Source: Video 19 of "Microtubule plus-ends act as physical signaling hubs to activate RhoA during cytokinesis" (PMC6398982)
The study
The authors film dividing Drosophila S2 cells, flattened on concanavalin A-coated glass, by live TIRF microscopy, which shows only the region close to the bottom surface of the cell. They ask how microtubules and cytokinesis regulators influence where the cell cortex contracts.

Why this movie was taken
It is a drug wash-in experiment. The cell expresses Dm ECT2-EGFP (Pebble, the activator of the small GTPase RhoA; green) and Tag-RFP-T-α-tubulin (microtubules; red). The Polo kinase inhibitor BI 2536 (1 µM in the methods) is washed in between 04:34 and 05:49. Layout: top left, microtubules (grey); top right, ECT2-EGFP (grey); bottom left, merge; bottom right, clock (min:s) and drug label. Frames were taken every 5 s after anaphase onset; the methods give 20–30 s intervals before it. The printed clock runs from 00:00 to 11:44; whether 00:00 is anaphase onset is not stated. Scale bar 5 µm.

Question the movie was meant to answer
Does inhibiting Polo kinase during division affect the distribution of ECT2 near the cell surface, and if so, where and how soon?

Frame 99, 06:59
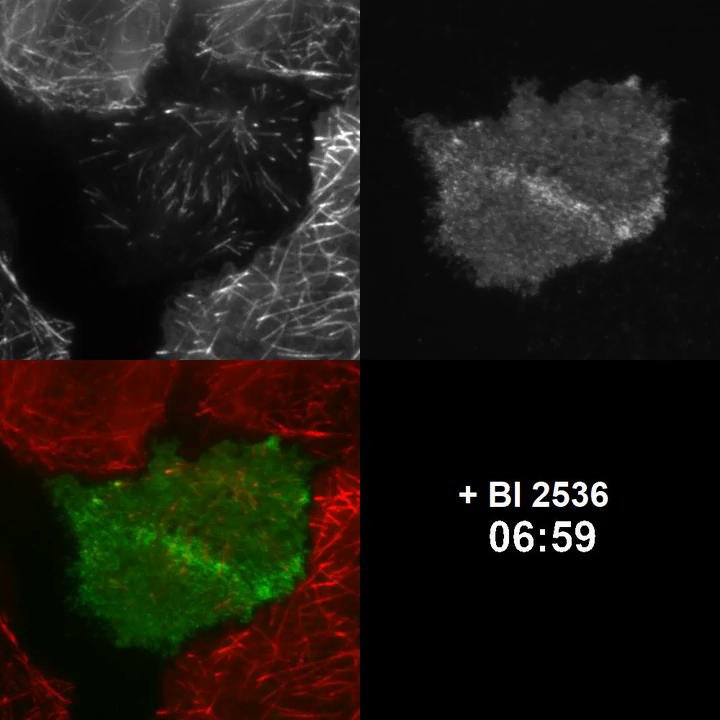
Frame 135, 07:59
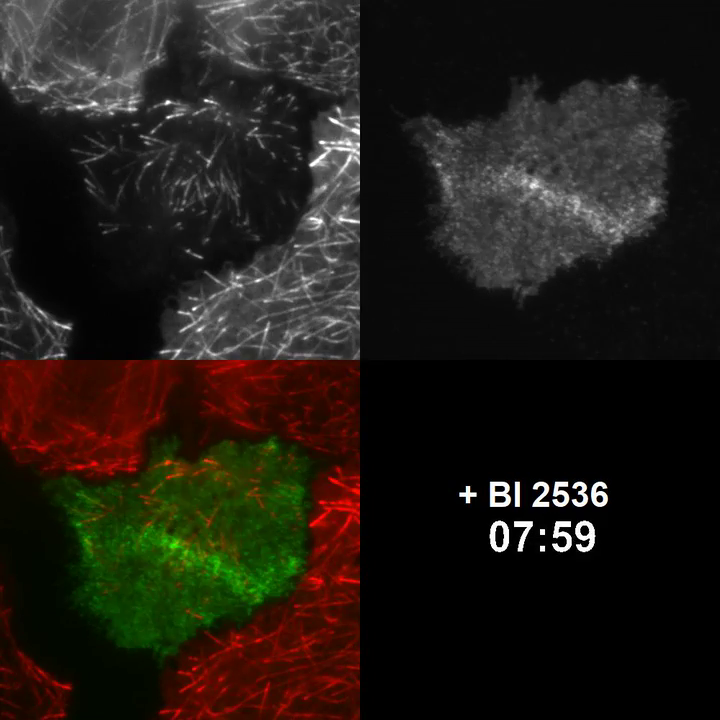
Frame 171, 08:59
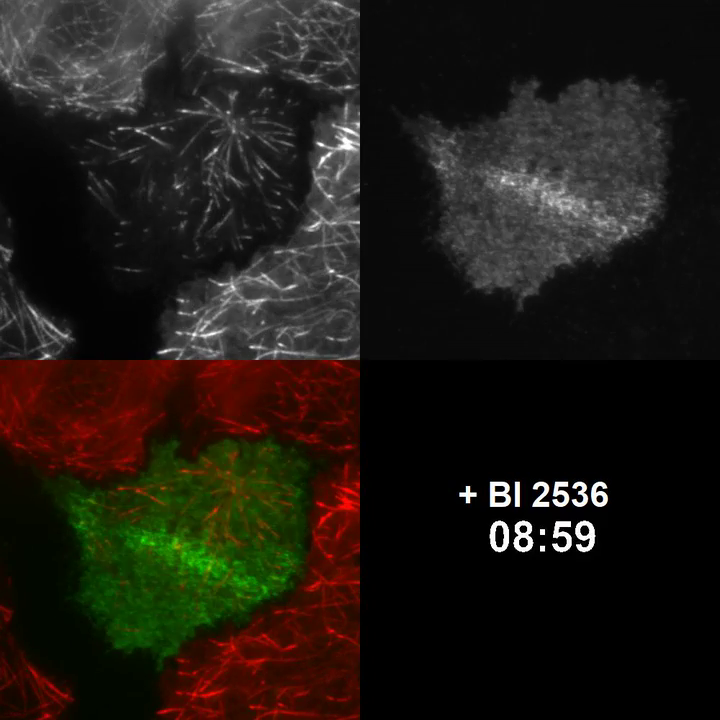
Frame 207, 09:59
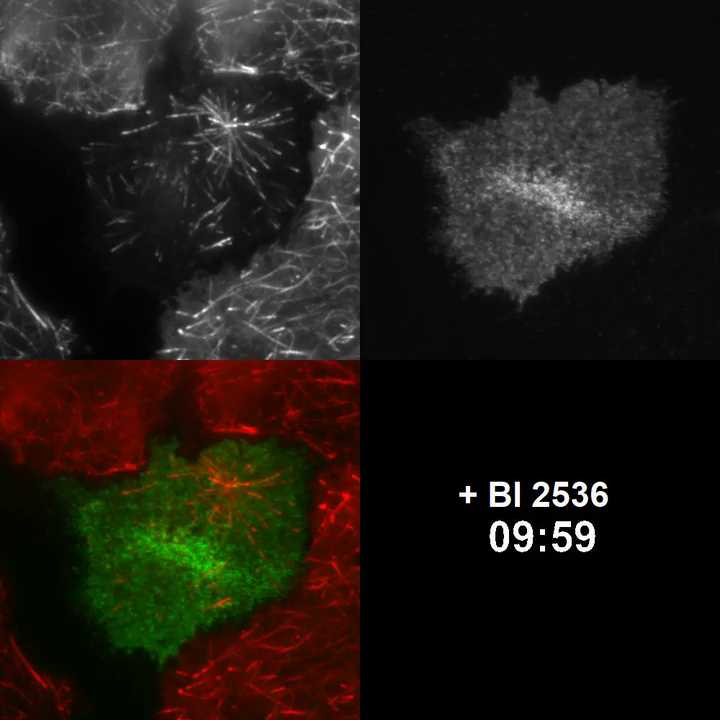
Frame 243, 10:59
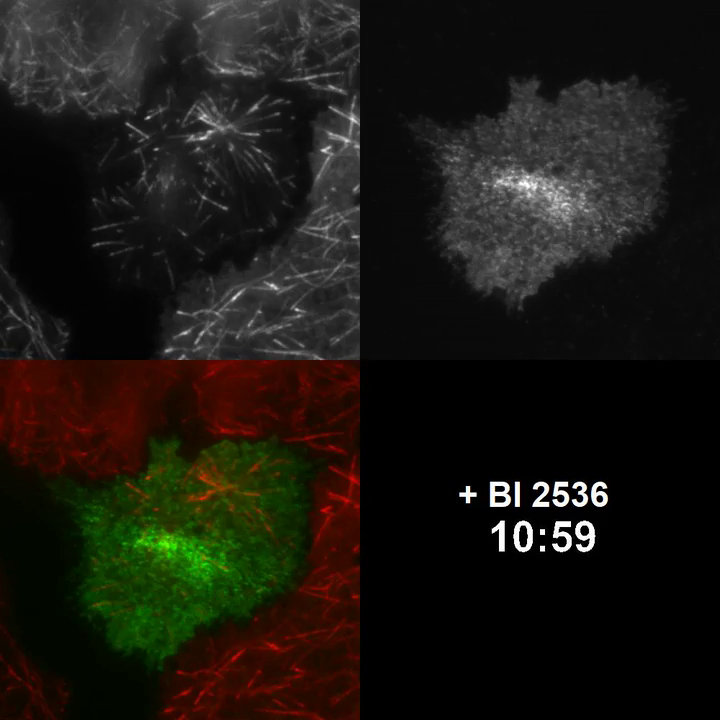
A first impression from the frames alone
ECT2 is lost from the outside inward, so the band collapses toward its centre instead of fading everywhere. Seen: under BI 2536 the caps beside the upper aster fade first, then the right end of the band. The left flank weakens later and incompletely, while the middle persists and brightens. At 06:59 the ridge spans the footprint with a strong patch at the right margin; by 11:44 it is a compact patch left of centre with a dim trail to the right. Established: in human cells Plk1 phosphorylation of the centralspindlin RacGAP subunit promotes ECT2 binding. Inference: the notes describe two pools, labile margin and stable centre. The order of loss also fits a gradient, in which ECT2 retention falls with distance from the midzone. Phosphates or active kinase may last longest near the central spindle. A gradient predicts a moving boundary; two pools predict loss in place.

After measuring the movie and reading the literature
Under Polo inhibitor, ECT2 band shortens toward centre
In one filmed fly cell given a Polo kinase inhibitor, the furrow activator ECT2 fades from both ends of its equatorial band while the middle keeps brightening, but without a vehicle control neither the drug as cause nor a travelling edge or activity gradient is shown.

What this cannot show comes first. There is one posted ECT2 cell with the Polo inhibitor, one untreated ECT2 cell and no vehicle wash-in, and Polo activity was not measured. Drug causation and mechanism are untested.

In the one drug cell the RhoA activator ECT2 forms a stripe across the equator as the drug arrives. Measured along its axis against polar cortex, the stripe first spans the footprint. By 11:44 excess at the right end has fallen from about 0.5-1.0 to 0.2 or less, while the centre rises to 1.0-2.4. A wider window agrees. The shortening is real, and the caps beside the upper aster do fade before the right end. The left side contradicts the first reader: it drops by about 08:19, before the right, and partly recovers.

Central brightening is ordinary, because the untreated cell shows it too. What differs is that this cell keeps both ends for about six minutes and one to the end. Some cap loss may also be normal, since the paper describes polar tips losing these regulators without drug.

A travelling edge is not supported. Raw loss times on the right look graded, but one shared time near 09:32 fits as well (p=0.6). The test had good power only for the apparent slope, so a shallow gradient stays open. Texture shows no inward drift on the right, although total excess is roughly conserved.

The reading I prefer, at about 45%, is Polo-dependent ECT2 at flank plus-tip contacts and a less sensitive central population. It is helped by flank MKLP1 clusters that persist under BI 2536 in Video 13, and by Video 15, where rim Rhotekin falls while the centre rises, though under an Aurora B inhibitor. It is weakened by the two BI 2536 Rhotekin movies: neither shows a rising centre; in Video 17 the whole cell fades with rim and centre in proportion, and in Video 18 the rim falls modestly with a flat centre.

The source reports ECT2 loss from contact points here (n=4) and rim-before-midzone Rhotekin loss with Binucleine 2. I found no remark or figure on persistent central ECT2 under BI 2536; the reporting form's 'Fig. 4F' does not exist in the published figure. Human work makes midzone ECT2 the Plk1-dependent pool, so persistence is mildly surprising. Incomplete inhibition, slow dephosphorylation or another anchor could each explain it, and this movie cannot choose.

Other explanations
(1) Graded retention with an inward boundary, 20%. For: ordered raw half-loss times on the right and the cap, flank, ridge sequence. Against: graded timing adds nothing once floor and amplitude are free (p=0.6); left side not outside-in. Low power below 20 s/um leaves a shallow gradient open.

(2) Normal maturation or CS-TIP patterning, 22%. For: Video 6 also brightens centrally and weakens at one end late; the paper describes polar tips losing these regulators by about 10 min in untreated cells, which could explain the cap loss without drug. Against: Video 6 keeps both equatorial ends longer. One control cell, no vehicle.

(3) Inward transport or contraction, 6%. For: total excess roughly conserved. Against: right-flank texture shift 0.13 um/min or less; added shifts of 0.5, 1 and 3 um/min read back as -0.29, -0.82 and -2.86. The left readings scatter (-0.4 to +0.29) and texture decorrelates in tens of seconds, so slow flow is poorly tested.

(4) Edge thinning, focus or bleaching, 5%. For: extreme edge and cap discs end below polar level; noise changed across the exchange gap. Against: polar signal, polar rim ratio and area nearly steady; wide window agrees.

(5) Fewer microtubule contacts at the flanks, 2%. Against: mean tubulin signal in the right windows about flat, 19-28. Individual plus-tips not counted.

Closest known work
PMC6398982 (source, opened): nearest. Same movie; reports flank ECT2 loss under BI 2536 and slower midzone Rhotekin loss under Binucleine 2. Left as new: ECT2 at the band centre persists and rises under BI 2536 in this one cell.

PMC2680334 (Wolfe 2009, passages opened): Plk1 phosphorylation of HsCyk-4 recruits Ect2 to the human central spindle. Differs: the midzone pool is the Plk1-dependent one.

PMC5177604 (Kotynkova 2016, passages opened): separate midzone and membrane ECT2 pools in human cells; cites PLK1 inhibition as abolishing midzone ECT2; a BRCT1 mutant loses most midzone and equatorial enrichment but still furrows. Differs: mutant, not acute loss along a band.

PMC2680336 (abstract only): midzone Plk1 self-organisation is needed for the furrow signal.

PMC1894651 (abstract only): Feo/Klp3A bring Polo to the midzone in fly cells.

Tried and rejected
Moving boundary: unsupported, not excluded. Inward flow: none detected on the right, with synthetic-shift control (the first run, a check, stopped with an error). Band leaving the line: rejected. Edge retraction or bleaching: not the main cause along the band, but contributes in the outermost 1-2 um and caps. SVD: uninformative on pool number, one component 83%. Rhotekin as a BI 2536 replicate: came out against. Video 18 fixed masks discarded, rim masks sat partly off the cell; Video 18 MKLP1 masks in a check also discarded, mask area swings from 189 to 298 um2.

